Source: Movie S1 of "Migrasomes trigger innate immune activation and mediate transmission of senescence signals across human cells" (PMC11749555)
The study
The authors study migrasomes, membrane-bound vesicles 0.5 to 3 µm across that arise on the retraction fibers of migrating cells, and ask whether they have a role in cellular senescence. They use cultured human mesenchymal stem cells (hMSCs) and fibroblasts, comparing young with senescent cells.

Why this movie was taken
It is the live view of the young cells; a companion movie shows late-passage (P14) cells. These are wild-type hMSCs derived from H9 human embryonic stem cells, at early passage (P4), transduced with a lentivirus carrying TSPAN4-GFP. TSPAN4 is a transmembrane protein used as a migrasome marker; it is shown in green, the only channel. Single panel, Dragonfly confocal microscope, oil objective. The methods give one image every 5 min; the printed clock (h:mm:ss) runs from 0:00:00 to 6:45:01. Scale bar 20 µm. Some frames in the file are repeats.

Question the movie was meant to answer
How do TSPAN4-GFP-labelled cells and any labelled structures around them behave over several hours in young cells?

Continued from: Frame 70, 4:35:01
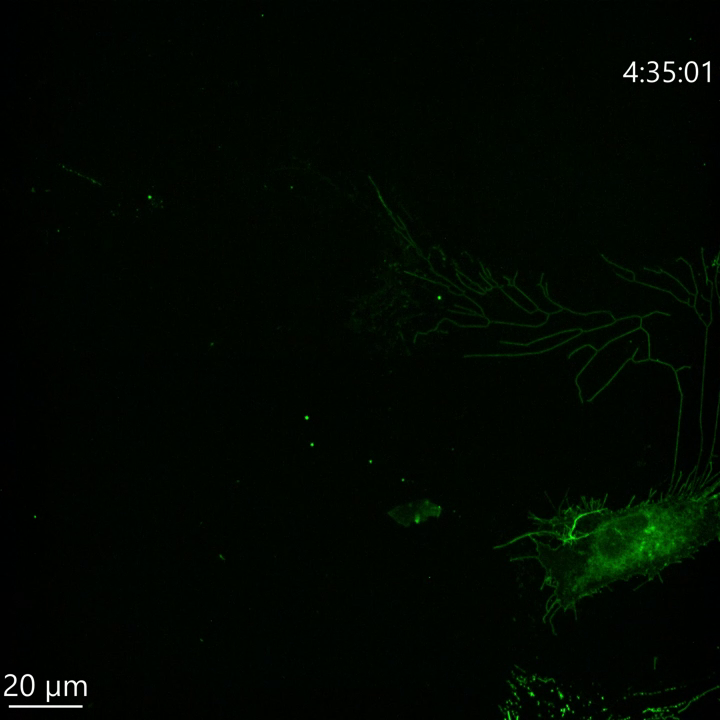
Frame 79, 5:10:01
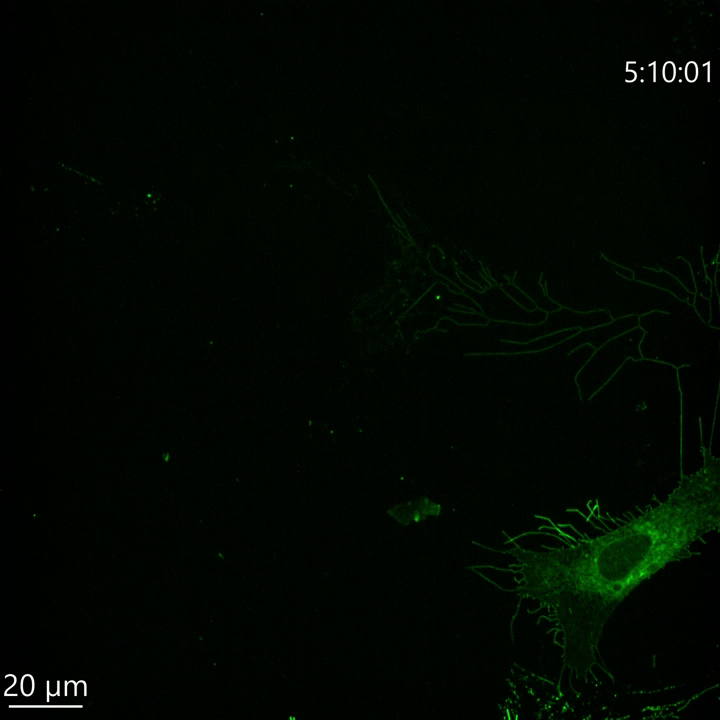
The central cell polarizes along two opposed arms, driving its lower corner into a new front while its rear stops retracting and re-spreads. The corner advances in stages, probing with spikes and then filling with a broad lamella. By 5:10 this arm is about 17 µm longer, with splayed tips touching the beaded fibers abandoned by the lower cell; no uptake is visible. The smooth, concave margin opposite the spiky front suggests tension between the arms, and the nucleus follows by only about 6 µm.

Between 4:45 and 5:00 the bright loop straightens and separates into kinked fibers that remain on the upper margin as it withdraws, so it was probably bundled fibers rather than a membrane fold. The rear lobe spreads to the strand bases by 4:50. One strand then breaks by 5:00, leaving a stub, and its former junction kinks sideways, which fits tension release within the linked network.

In the oldest field, the loose fiber swings through about 70° around its held end by 5:00, then stops. Its tip travels about 13 µm, and nearby puncta are displaced in the same period, as if an unlabelled cell swept past both. The puncta again behave more like loose vesicles than migrasomes, and no convincing migrasomes appear on the remaining fibers.

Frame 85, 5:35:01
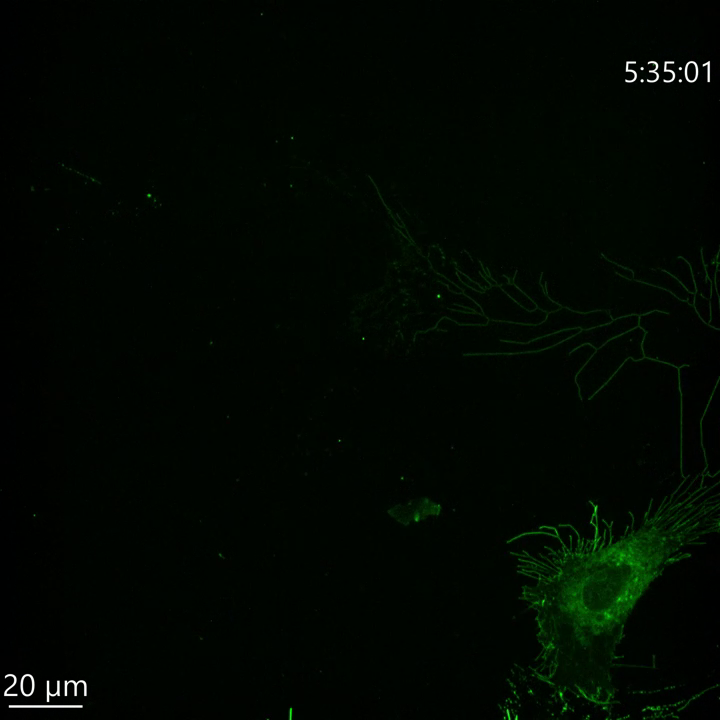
The central cell ends its tug-of-war between two arms: the lower arm becomes the front while the rear and the former spiky front are withdrawn. The lower arm broadens into a thin lamella whose curved edge overlaps the beaded fibers left by the lower cell, though uptake cannot be judged. By 5:35 it also sends a straight filopodium about 12 µm sideways to a small shed rod, showing that fronts can reach old membrane well beyond the lamella. The rear lobe holds until 5:25, then collapses by 5:30 and draws back further by 5:35, leaving a dense array of nearly parallel fibers, about 20 µm or more long. Myosin-driven tension overcoming rear adhesions would fit this. The nucleus moves about 9 µm, mostly late.

The spiky front draws in its longest tips by about 10 µm, then its margin recedes behind a comb, so these remaining spikes are now mainly retraction fibers. The bright kinked fibers keep their outer ends as the upper margin withdraws. By 5:35 the stub and its neighbor form a single bent strand, again suggesting merging. The fiber that had swung across the oldest field is lost by 5:35. The new fibers look mostly smooth, so abundant retraction fibers still carry no convincing migrasomes.

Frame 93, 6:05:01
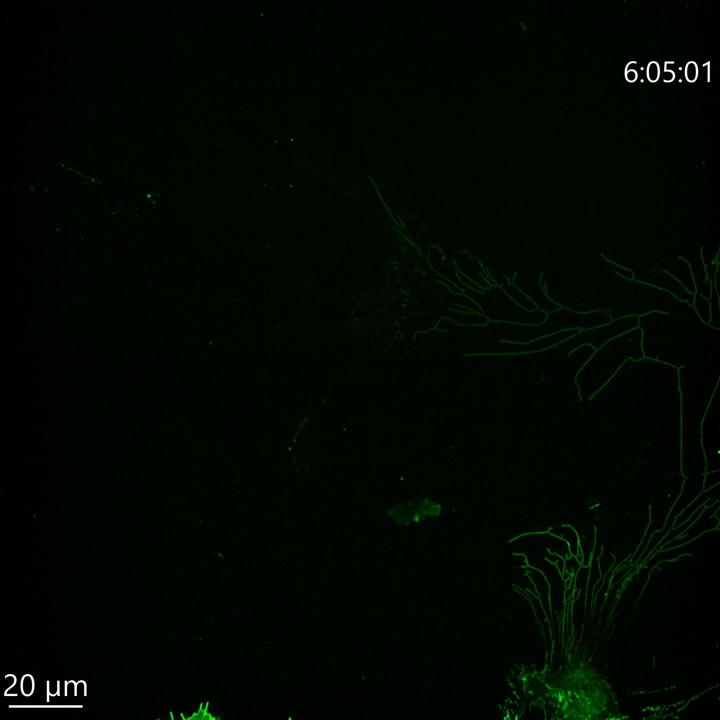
The central cell crawls out through its lower front, and its rear becomes almost entirely retraction fibers. The tail has thinned to a neck by 5:45 and is withdrawn by 5:55; the rear edge then moves off by a further 20 µm or so by 6:05. The pictures at 5:50 and 6:00 repeat the ones before them, so they do not show pauses, and steady contraction fits as well as stepwise release of adhesions.

Most outer tips hold, so the short comb becomes a converging fan more than 30 µm long. One bright kinked fiber breaks by 5:55, leaving a roughly 2–3 µm fragment near its old tip: directly visible shedding, but of a fiber piece. Small beads on other fibers remain too ambiguous to call migrasomes. Beaded material persists beside the new front, so any uptake is incomplete.

The older network is stable. A punctum within it vanishes by 6:05 after sitting still for two hours without growing, as a loosely attached vesicle might. A faint streak of beads beyond the oldest field becomes clearer, possibly material carried by an unlabelled cell. Another labelled cell's spiky margin enters below.

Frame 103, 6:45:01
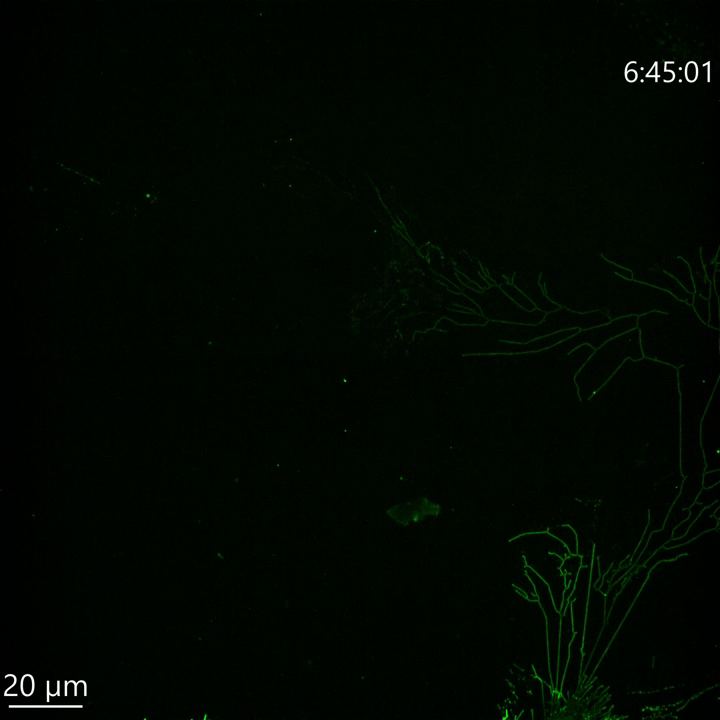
The central cell completes its exit through the lower front, leaving its rear as membrane fibers. Short spikes line its rear edge from 6:10, and its body dims and recedes, mostly after 6:25; by 6:45 a dense comb, probably new retraction fibers, occupies the place it left. The older fan keeps most of its outer anchors but resolves into fewer, straighter strands, mainly by 6:25. Tension probably zips neighbors together while weaker ones detach, although sharper focus contributes. On one side, a single strand roughly 35 µm long now carries the load, beside a kinked, apparently unloaded branch.

The shed fiber fragment dims by 6:10 and is only faint dots by 6:20, so fiber pieces can disintegrate within half an hour of being shed. A submicrometre punctum appears near an older fiber's tip at 6:20 and persists without obvious growth, so it could be a nascent migrasome or an attached vesicle. The beaded streak disappears, confirming that it was transient.

Over almost seven hours, this young cell makes abundant, durable, remodeling retraction fibers but no convincing migrasomes; whether senescent cells differ requires the companion movie.

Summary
Migrating mesenchymal stem cells push out a front, contract and release their rear; where rear adhesions hold, membrane is drawn into retraction fibers, on which migrasomes can form. TSPAN4-GFP marks the cell surface, intracellular vesicles and this left-behind membrane. The central cell first withdrew a margin around stationary fiber tips (0:10), collapsed its rear arm (0:25), then crawled roughly 80 µm by 2:30, steering by competing lamellae. It turned at 2:45–3:00, and its tail snapped back about 40 µm between 3:00 and 3:10, probably through adhesion failure. After a tug-of-war between two arms (4:35–5:35), it left through its lower front from 5:55. Each withdrawal paid out new fibers, which were pulled into branched networks. The oldest comb was kinked and fragmented by a front that swept across it from 1:40, and the lower cell's abandoned fibers became beaded, but much of the central cell's later network persisted, dimmer, to 6:45.

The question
Young cells stayed motile, repeatedly changed direction and left abundant retraction fibers, many lasting hours. I saw no swelling that clearly grew round on a fiber as a migrasome should. The answer is therefore partial: cell and fiber behavior is clear (1:00, 2:30, 4:35, 6:45), whereas migrasome production looks low but cannot be counted. Beads on the lower cell's fibers are about 0.6 µm wide and do not enlarge from 1:25 to 4:35, so fragmented fibers fit as well as small migrasomes. Only one cell was followed at length; pictures are 5–10 minutes apart because many are repeated, and focus, blur and dimming could hide small or brief migrasomes. TSPAN4-GFP overexpression itself raises migrasome formation [PMC12408842]. In the P14 movie, one cell's fiber trail carries more separate puncta than the central cell's network, but the lower young cell's fibers are similarly beaded; counts across many cells are needed.

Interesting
Fibers have different fates. The damage front crossed the oldest comb at about 0.4 µm per minute, near a crawling cell's speed, after a cluster of faint puncta moved up to it. A V-shaped remnant broke up at 1:25, and a loose fiber swung about 70° by 5:00. An unlabelled cell, perhaps engulfing membrane, is the likeliest cause, but none was seen directly. Brightfield with a membrane dye would show it.

Fibers behave as a linked, tension-bearing network. They gather into Y-junctions (3:20–6:45), and one junction kinks when a strand breaks (5:00). I am fairly confident of mechanical coupling, but not of membrane fusion. Laser cutting would test recoil; photobleaching or electron microscopy would show whether membranes are continuous.

The central cell crosses another cell's beaded fibers (5:10–6:45). It might follow or ingest such membrane, returning TSPAN4 to its vesicles. Contact is clear, uptake unproven, since beads remain and fresh fibers cover the site. Mixing cells with differently labelled TSPAN4, with a pH-sensitive tag, would reveal uptake; seeding cells on patterned fiber remnants would test guidance.

